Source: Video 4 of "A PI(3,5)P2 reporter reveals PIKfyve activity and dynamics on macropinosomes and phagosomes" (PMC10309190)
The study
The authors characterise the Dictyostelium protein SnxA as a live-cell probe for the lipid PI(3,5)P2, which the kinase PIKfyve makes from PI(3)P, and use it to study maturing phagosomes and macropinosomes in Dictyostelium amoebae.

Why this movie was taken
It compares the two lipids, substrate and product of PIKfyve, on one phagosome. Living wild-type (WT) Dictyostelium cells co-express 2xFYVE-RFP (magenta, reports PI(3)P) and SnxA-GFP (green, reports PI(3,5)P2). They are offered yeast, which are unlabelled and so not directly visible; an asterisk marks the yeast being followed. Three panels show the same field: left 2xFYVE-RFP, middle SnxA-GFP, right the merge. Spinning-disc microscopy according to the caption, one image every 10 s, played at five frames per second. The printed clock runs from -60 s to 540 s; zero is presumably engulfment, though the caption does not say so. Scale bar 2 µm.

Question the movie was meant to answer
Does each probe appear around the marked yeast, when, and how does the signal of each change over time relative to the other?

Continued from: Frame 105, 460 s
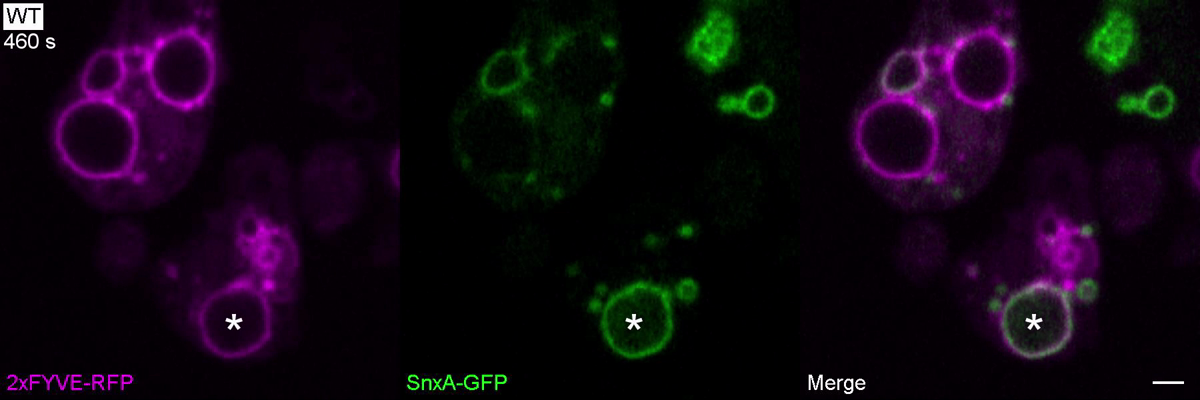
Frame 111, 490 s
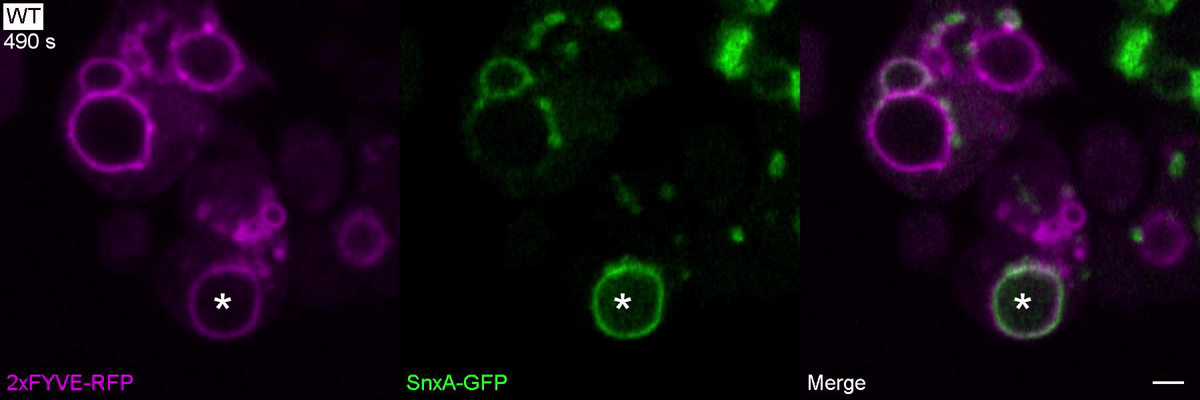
The marked phagosome is shifting its balance further from substrate to product, nearly 3 min after its SnxA ring became nearly complete. SnxA-GFP brightens further by 470 s and then stays high. The 2xFYVE ring is thin but unbroken and about a quarter dimmer at 490 s than at 440 s. The large PI(3)P rim in the left cell does not dim, and small PI(3)P-rich vesicles above the phagosome in the same cell remain bright, so neither bleaching nor general probe loss explains it. The PI(3)P decline is probably local to this compartment, though those vesicles may also draw probe away from it.

Its SnxA-positive neighbours keep rearranging. The shoulder vesicle of 460 s breaks into fuzzy spots at 470 s, while a dense patch appears on the opposite shoulder and shifts down that flank by 480 s. By 490 s few separate vesicles remain at the rim, and SnxA is thickened along the top. Fusion could explain this, but flattening against the phagosome or loss of focus could too.

In the left cell, SnxA vesicles collect along one side of the largest PI(3)P compartment, whose rim still lacks continuous SnxA. The PI(3)P-rimmed compartment entering at right likewise has only a small SnxA vesicle beside it.

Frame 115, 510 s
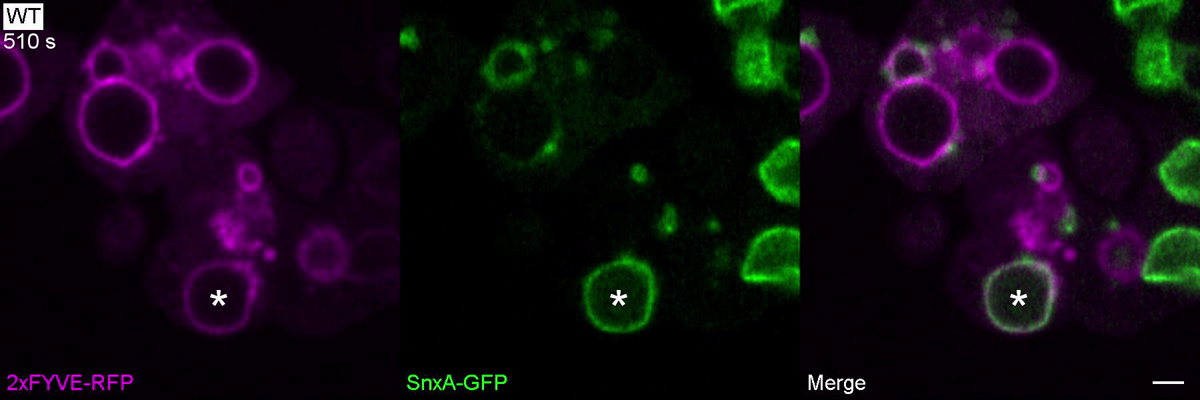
The marked phagosome keeps PIKfyve's product while its PI(3)P continues to fall slowly. SnxA-GFP remains a strong, continuous ring about 190 s after it became nearly complete. By 510 s 2xFYVE-RFP is faint along the base and the side away from the small vesicles, and somewhat stronger on the shoulder beside them. Because the PI(3)P-rich vesicles above stay bright in the same cell, general probe loss is unlikely, though competition or focus could contribute. The SnxA thickening along the top narrows to a small peak by 500 s, so much of it was probably flattened or docked vesicle membrane.

In the left cell, the SnxA patch on the largest PI(3)P compartment shrinks and shifts along one flank without spreading clearly around its rim.

Large compartments entering at right carry strong SnxA, the lower with only a barely visible 2xFYVE outline. They could be late, PI(3)P-poor compartments, or their cell may express 2xFYVE weakly. Bleed-through is an unlikely source of the outline, since equally strong SnxA in the cell above gives no such signal.

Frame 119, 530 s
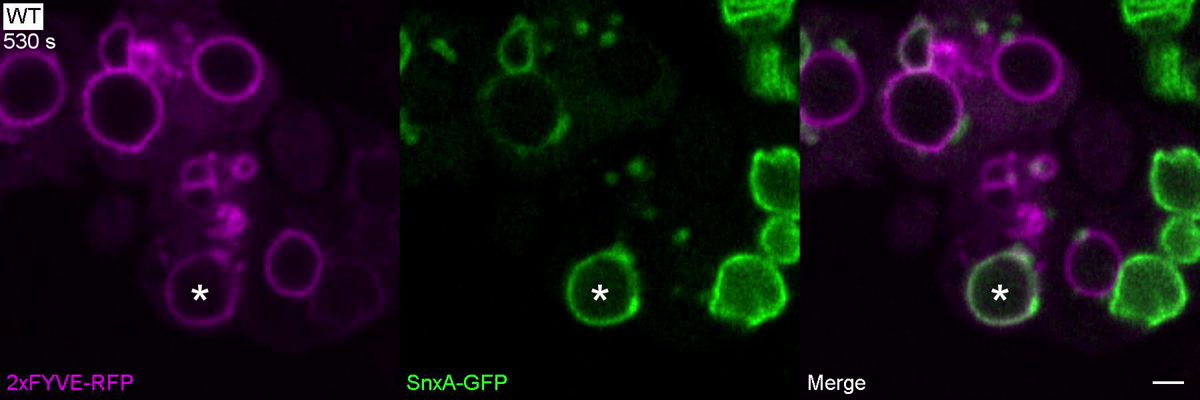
The marked phagosome stays in its late dual-lipid state, about 210 s after its SnxA ring became nearly complete. SnxA-GFP remains strong and continuous, while 2xFYVE-RFP is thin but unbroken and falls no further detectably. SnxA thickens on the shoulder and flank facing the vesicle cluster, probably as vesicles dock or flatten there. Nearby PI(3)P-rich vesicles open into small angular rings with SnxA spots beside them.

In the left cell, the largest PI(3)P compartment may be starting the same step. Its SnxA patches extend to several sites, and a faint outline follows nearly all of the rim, at both 520 s and 530 s, while the other large compartment in that cell keeps a bare rim. This resembles the marked phagosome's first trace of product, though it is weak enough to need later frames.

The lower SnxA-rich compartment entering at right now appears to share cytoplasm with the brightly PI(3)P-rimmed one, which makes weak 2xFYVE expression a less likely explanation and favours a late, PI(3)P-poor compartment.

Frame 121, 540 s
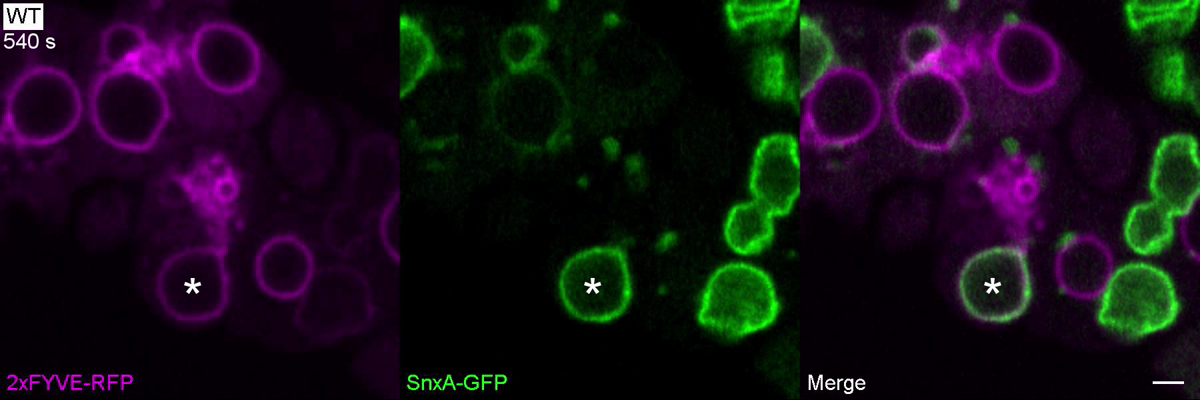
The marked phagosome ends the movie still carrying both lipids. Most of the SnxA thickening on its shoulder and flank at 530 s is gone by 540 s, leaving a strong, continuous ring with a small bright spot on that flank. The excess was probably docked or flattened vesicle membrane, while the ring is the phagosome's own PI(3,5)P2. 2xFYVE stays thin but unbroken, and the PI(3)P-rich vesicles draw back into a cluster trailing down to the shoulder.

In the left cell, the largest PI(3)P compartment keeps its faint SnxA outline as the brighter flank patch fades. This supports the onset of PI(3,5)P2 in its own membrane, though the recording ends too soon to confirm it.

For this phagosome, then, the PI(3)P ring is nearly complete by 30 s and strengthens for several minutes. PI(3,5)P2 appears at about 280-320 s and keeps rising to about twice its 380 s level, while PI(3)P drops to roughly half its peak without disappearing. In other Dictyostelium cells PIKfyve itself is on the phagosome from about 30 s to 120 s [PMC13143211], so the delay seen here may reflect late kinase arrival, late activation or a SnxA detection threshold; no probe here reports the kinase, and whether fusion delivers product remains unresolved.

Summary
Dictyostelium gives each new phagosome a changing lipid identity that directs its fusion and digestion. Vps34 is known to make PI(3)P, which PIKfyve converts to PI(3,5)P2. Here one amoeba enclosed the marked yeast at about 0 s, when its membrane carried neither lipid detectably. PI(3)P appeared first, with 2xFYVE on part of the membrane at 10 s, a nearly complete ring by 30 s and a smooth one by 40-50 s that went on brightening until about 230-320 s. Through these four minutes older SnxA-bearing vesicles clustered against the phagosome, scattered and regrouped. PI(3,5)P2 appeared on the phagosome itself as faint arcs at 270-280 s, a nearly continuous ring by 310-320 s and a clear one by 370-380 s. It then kept rising, about twofold more by 540 s. 2xFYVE was somewhat lower from 340 s, fell steadily after 440 s and levelled off by 510 s at about half its peak, but never disappeared, so substrate and product coexisted for at least three and a half minutes, fitting partial conversion or continued PI(3)P supply. Whether fusion contributes to the switch is not resolved here.

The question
Both probes appear around the marked yeast, in sequence, and the movie answers this clearly for one phagosome. Neither lines it at 0 s. 2xFYVE rings it by 30 s, and at 70 s the ring is complete while SnxA marks only neighbouring vesicles. SnxA follows more than four minutes after PI(3)P, thin at 340 s, then strong at 460 s and stronger at 540 s. This is late: SnxA usually reaches phagosomes about 120 s after engulfment [PMC13143211], and a wild-type phagosome in a companion movie is ringed by about 140-150 s. The relative change is opposite after about 440 s: SnxA climbs while 2xFYVE falls by about a third. The left cell's large PI(3)P rims keep their brightness to 510 s, so bleaching is not the main cause, but focus and competition for probe are not excluded. In other work phagosomal 2xFYVE was maintained for at least 50 min [PMC13143211], so a lasting loss should not be assumed. Zero as engulfment is presumed, and sealing was not seen directly.

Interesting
First, large compartments apparently sharing cytoplasm differ in lipid identity. In the left cell at 460 s, two have PI(3)P without continuous SnxA beside a smaller dual-lipid one; by 520 s only the larger has gained a faint SnxA outline. I am confident of the difference, less of the cause. PIKfyve is known to sit on phagosomes only from about 30 s to 120 s [PMC13143211], so age and local activation are both candidates. Imaging tagged PIKfyve with SnxA on slow phagosomes like this one would show whether late arrival or late activation sets the delay.

Second, SnxA-positive vesicles dock from 70 s, over three minutes before the phagosome gains SnxA, so contact alone does not transfer the lipid. Related work found that such vesicles, some of them macropinosomes carrying both lipids, dock and fuse with phagosomes, and that macropinosome docking and fusion need PIKfyve [PMC13143211]. Fusion is therefore likely in general but uncertain here. Faster volumetric imaging with acute PIKfyve inhibition after docking would separate delivery from local synthesis.

Third, PI(3)P-rich, SnxA-poor membrane piles onto one face of the phagosome at 340-360 s, and similar small vesicles gather beside it later and trail to its shoulder at 540 s. They could be young endosomes or PI(3)P membrane leaving it, which would help explain its weakening 2xFYVE. This is a guess; photoactivating a phagosome membrane protein would show whether membrane leaves.

